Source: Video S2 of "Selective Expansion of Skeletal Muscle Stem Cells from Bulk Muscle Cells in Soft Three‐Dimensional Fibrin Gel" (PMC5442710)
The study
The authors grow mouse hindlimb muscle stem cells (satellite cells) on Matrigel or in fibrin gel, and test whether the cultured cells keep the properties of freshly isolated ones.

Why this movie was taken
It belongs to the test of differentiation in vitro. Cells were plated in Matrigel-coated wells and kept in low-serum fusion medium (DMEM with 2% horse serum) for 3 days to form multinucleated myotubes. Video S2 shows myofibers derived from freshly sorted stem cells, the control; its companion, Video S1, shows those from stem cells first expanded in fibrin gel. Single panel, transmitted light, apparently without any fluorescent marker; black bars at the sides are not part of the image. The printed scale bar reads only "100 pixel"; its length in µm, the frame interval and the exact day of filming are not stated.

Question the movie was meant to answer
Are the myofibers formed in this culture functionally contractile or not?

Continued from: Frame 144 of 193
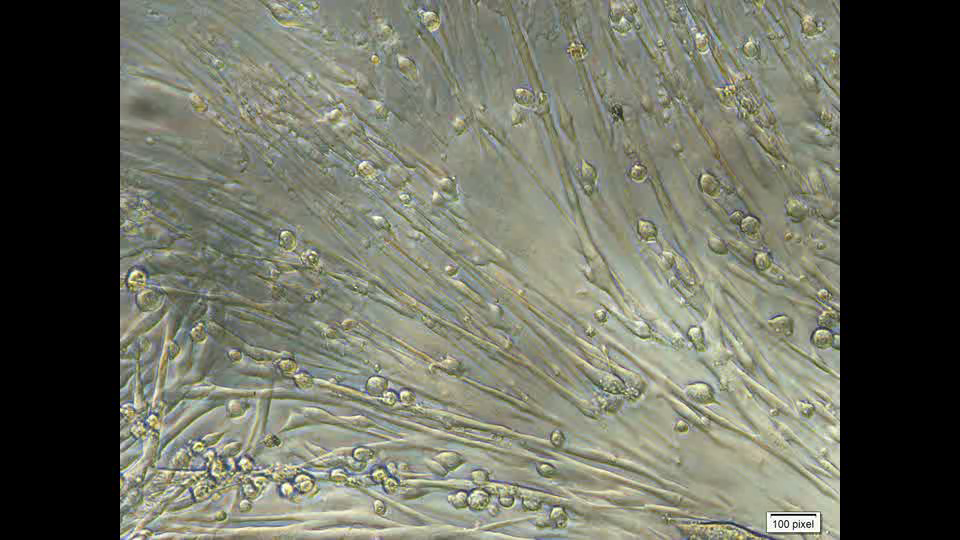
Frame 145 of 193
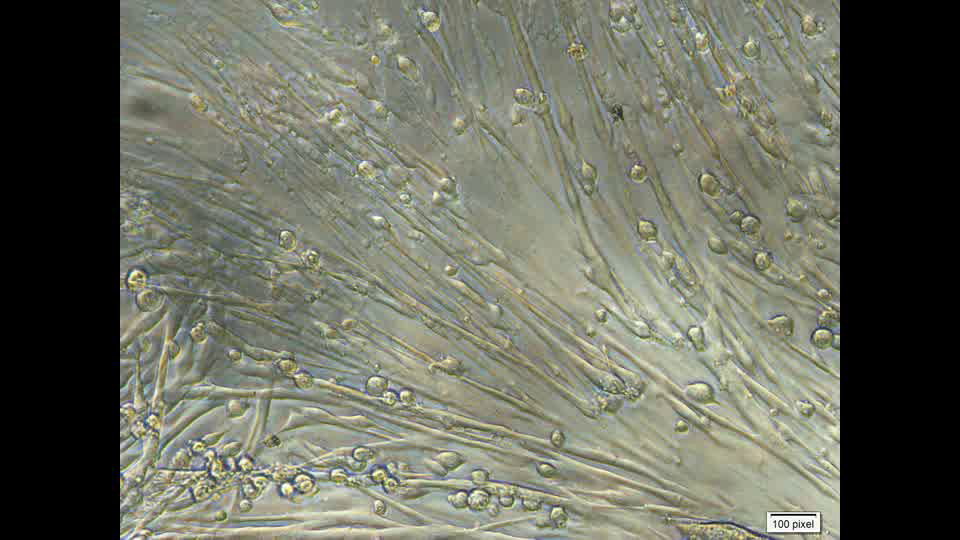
The myotubes stay close to rest over this single-frame step. The branched junction may shift very slightly toward the steep tubes, in its usual direction but by a small fraction of a twitch. The debris-laden tubes, the fan's converging clump and the trio and lone round cell on the transverse tubes hold their places. Fine detail breaks up in blocks at the same moment, so the small shift cannot be relied on.

If it is real, it could be the very beginning or end of a twitch whose peak fell between frames. Otherwise the steep tubes are simply between firings. The step adds nothing about whether they can contract, which the earlier twitches already showed.

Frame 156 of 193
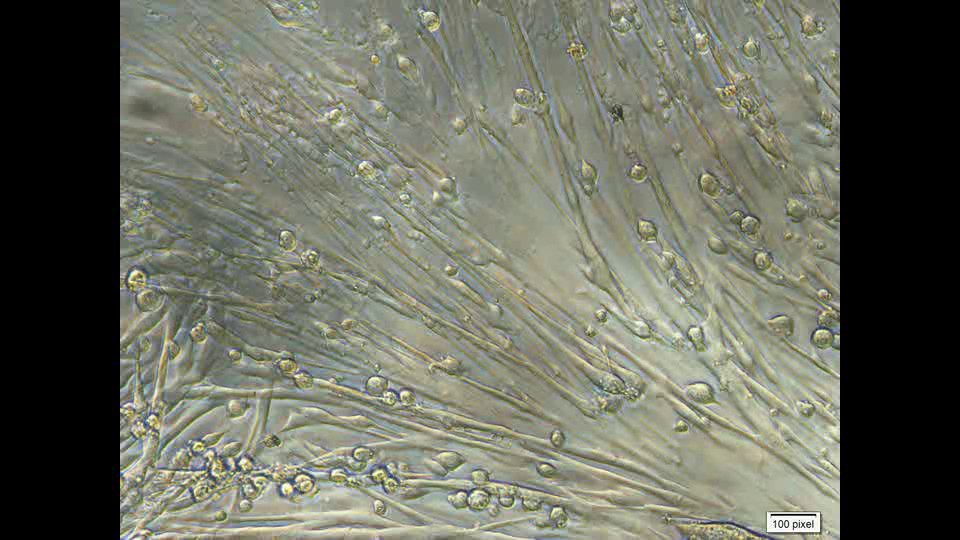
The outer set of tubes twitches weakly at frames 152–153, with the steep tubes otherwise at rest. The cell-bearing edge of the central fan moves most, along with the outer ends of the steep tubes, in the directions seen at frames 81 and 131. The central and debris-laden steep tubes barely follow, and all are back in place by frame 156. The clump where the fan converges, with its thin spike, does not move. Frames 152 and 153 are nearly the same picture shown twice, so they do not show a held contraction.

The outer pattern has now appeared three times with the central and debris-laden steep tubes contributing little. That suggests a reproducible group of tubes with its own contraction, or its own slower relaxation, rather than random movement. The still spike shows that a weak pull here is absorbed before it reaches the fan's far end, probably by Matrigel anchorage along the way.

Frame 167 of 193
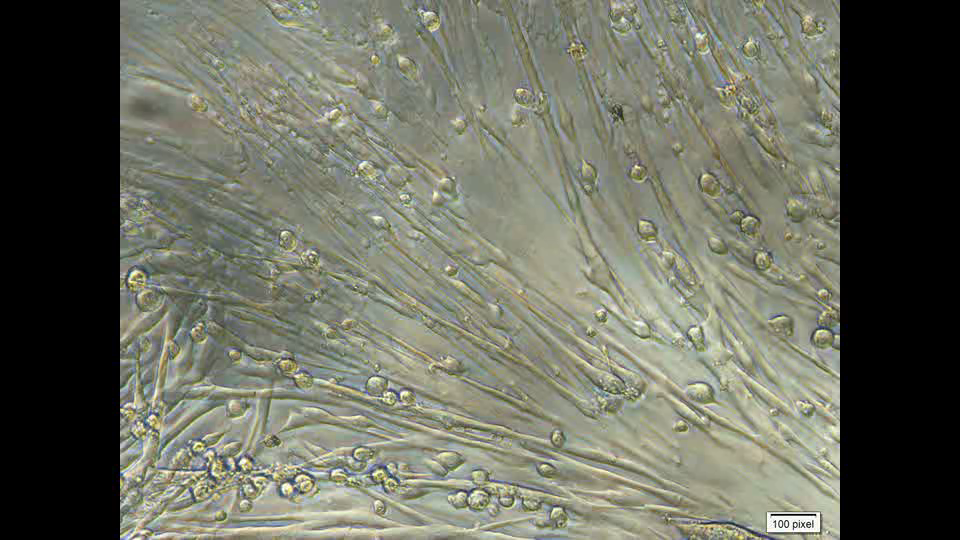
The steep myotubes twitch at least twice in this interval, both times below full strength. At frames 157–158, one picture shown twice, the debris-laden tubes, the branched junction, the outer ends of the steep tubes and the cell-bearing edge of the fan all pull along their usual axes, the first two at roughly half of a full twitch. At frame 166 the outer set pulls again, with the debris-laden tubes following weakly. A fainter outer pull may occur near frames 162–163. By frame 167 everything is back in place, and the fan's converging clump hardly moved.

Activity has become more frequent but weaker, with the outer set leading. The outer tubes may be firing more readily than the others, or more frames may be catching twitches away from their peak. Changing outlines in the granular clump are at least partly real here, since the tube beneath is moving it, although compression of such fine grains adds to the effect.

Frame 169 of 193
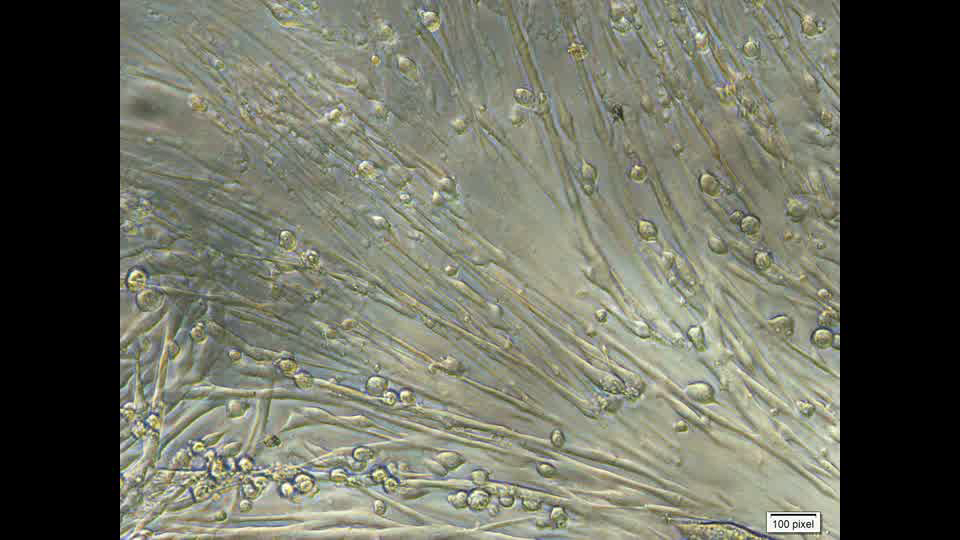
The steep myotubes begin to pull at frame 169. The branched junction and the debris-laden tubes shift slightly along their usual axes, and the lone round rider moves a little toward the junction, all in the directions of the earlier twitches but at about a quarter of full strength. The outer ends of the steep tubes and the fan edge have hardly moved. Fine detail breaks up in blocks at this same frame, but that would not bring the rider and junction toward each other.

The central and debris-laden tubes moving first, without the outer set, is what would be expected if a twitch starts in one group and reaches the other later. The small displacement could be the rising phase of a stronger contraction or a weak release that goes no further. Two frames are too few to decide between them.

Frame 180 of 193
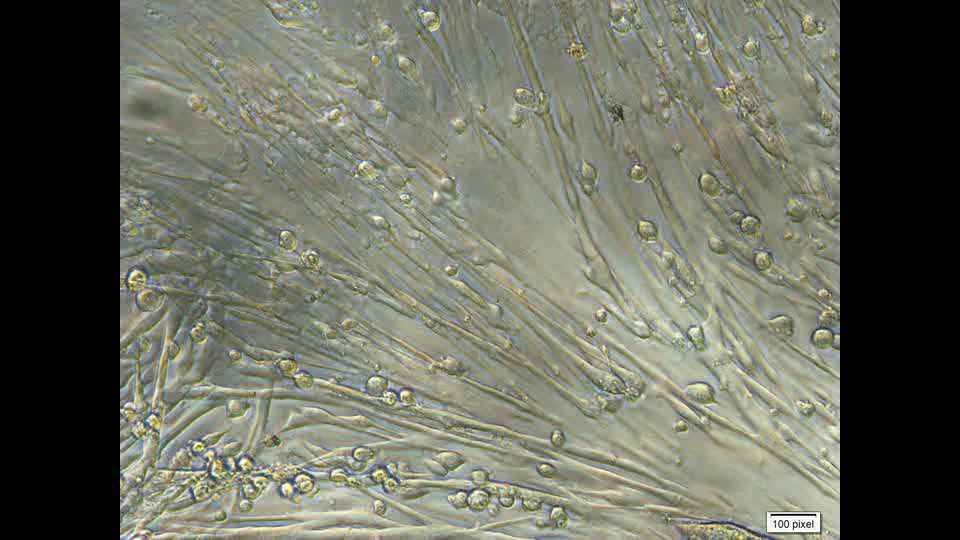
The pull in the steep myotubes grows into a full, broad twitch at frame 170 and has recoiled by frame 171. The debris-laden tubes, the branched junction, the outer ends of the steep tubes and the cell-bearing edge of the central fan all move strongly, and the fan's converging clump is tugged and springs back. Later, at frame 179, the outer set pulls weakly, with the debris-laden tubes and junction following less, and is at rest again by frame 180.

This is the clearest build-up in the recording: a small pull in the central and debris-laden tubes, then both sets together, then recoil. It suggests that these tubes lead and the outer ones are recruited by electrical coupling or by stretch, though a single sequence cannot establish that order. The weak pull at frame 179, with no strong twitch just before it, fits better with the outer tubes also being able to contract on their own. The transverse tubes stay still throughout.

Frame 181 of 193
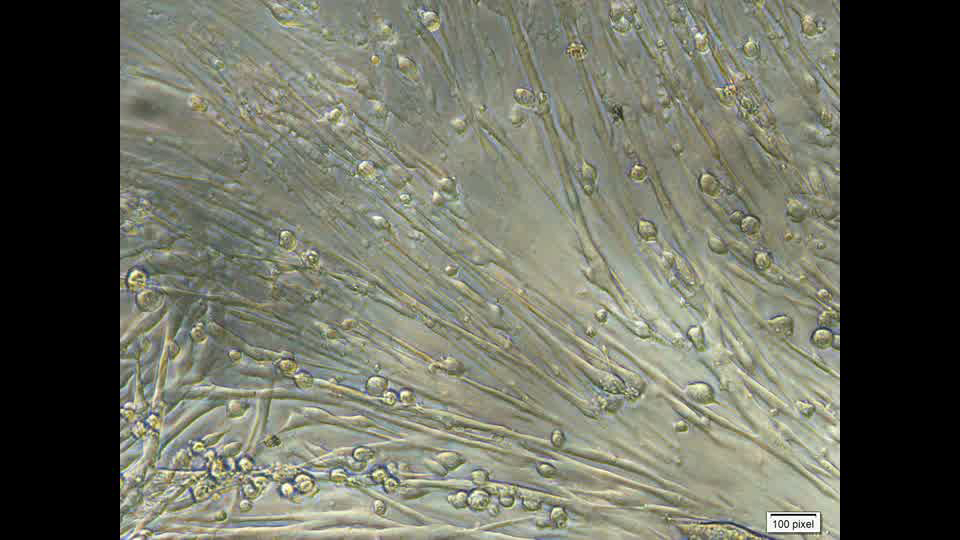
The myotubes are at rest over this single-frame step. The spindle-shaped rider, the pointed cell, the branched junction, the large oval cell and the spiked clump at the end of the fan all keep their spacing, while fine detail breaks into blocks across tubes and cell-free background alike.

That loss of detail is the regular 12-frame refresh of the video. Some twitches fell on the same cycle, such as those at frames 61 and 109, but others at frames 41, 55, 79 and 115 did not, so the refresh does not account for the contractions. The steep tubes have relaxed completely after their last weak pull, as expected when calcium has been cleared.

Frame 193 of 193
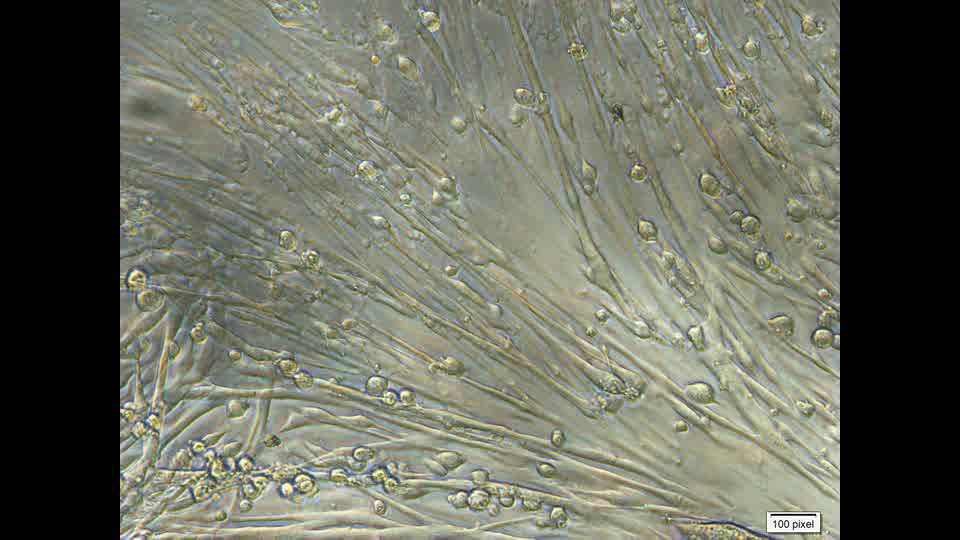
The myotubes rest for most of this last stretch, and the outer set may pull faintly at frames 192–193, at less than half the size of its earlier weak twitches. The spindle-shaped rider, the swelling on the thick steep tube and the spiked clump where the fan converges keep their spacing. The last frame is also a compression refresh, so this trace is uncertain.

The recording therefore ends with the steep tubes intact and able to relax after repeated contraction. They return to nearly the same place each time, which fits working calcium reuptake and attachments that have not failed. The transverse tubes and crowded corner never contracted visibly. They may be less mature, not electrically linked to the active group, or held too firmly to show a weak pull. Electrical pulses or acetylcholine, with calcium imaging, could separate these.

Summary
Satellite-cell progeny in low-serum medium had already formed a dense sheet of long, aligned myotubes by frame 1. In such tubes generally, depolarization releases calcium from the sarcoplasmic reticulum, myosin pulls on actin, and SERCA reuptake ends the contraction.

The steep tubes twitch repeatedly. Nine strong pulls occur at frames 11, 17–18, 41, 55, 61, 79, 109, 115 and 170, and weaker ones at 81, 131, 152–153, 157–158, 166 and 179. In the strong pulls, the debris-laden tubes slide along their axis by up to about a tenth of a rounded cell's width, and the branched junction and the round rider above it draw together. All recoil to nearly the same place by the next distinct frame. The outer ends of the steep tubes and the cell-bearing edge of the central fan move too, sometimes with little help from the others. The fan's converging clump is tugged slightly in strong twitches. The transverse tubes and crowded corner never visibly contract. Tension, calcium and membrane potential were not measured.

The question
Yes: some of the myofibers formed in this culture are functionally contractile. The evidence is repeated movement along fixed tube axes, opposed motion of points on the same tube, and full recoil, while other tubes in the same frames stay still. The 12-frame compression refresh does not explain it, because most twitches fall off that cycle and refreshes such as frames 121, 133 and 181 show no such pull. The contractions are small, local and irregular. No stimulus is stated, so they are probably spontaneous. The frame interval is unknown, and twitches confined to one frame suggest that others were missed, so rates cannot be given. The companion movie, apparently from fibrin-expanded cells, also shows brief local contractions, in more of its frames (about a third, against about a tenth here). With one field each and unknown frame intervals, that does not rank the two cultures.

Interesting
1. Two sets of tubes contract together or apart. The central and debris-laden steep tubes dominate at frames 17, 55 and 115; the outer ends and fan edge dominate at 81, 131, 152, 166 and 179; both pull at 11, 41, 61, 109 and 170. They may be separate groups linked by incomplete fusion, as proposed for nerve-free rat myotubes that fire together (PMC5095645), or one set may lag and relax later. The patterns are clear, the cause is a guess. Test: high-speed calcium and displacement imaging, with a myosin inhibitor to separate electrical spread from passive dragging.

2. The transverse tubes stay still beside active neighbours. They could be less mature, electrically isolated or more firmly anchored. Their stillness is clear, its cause unknown. Test: electrical or acetylcholine stimulation, then staining of the same tubes for sarcomeric α-actinin and the ryanodine receptor.

3. Some rounded cells slowly change outline or turn over the recording, especially a clump at the edge of the crowded corner, while nearby tubes keep their form. They could be dying cells that bleb, or loosely attached living cells. The slow change is visible, their identity is uncertain. Test: annexin V, Pax7, MyoD and myogenin staining after filming.

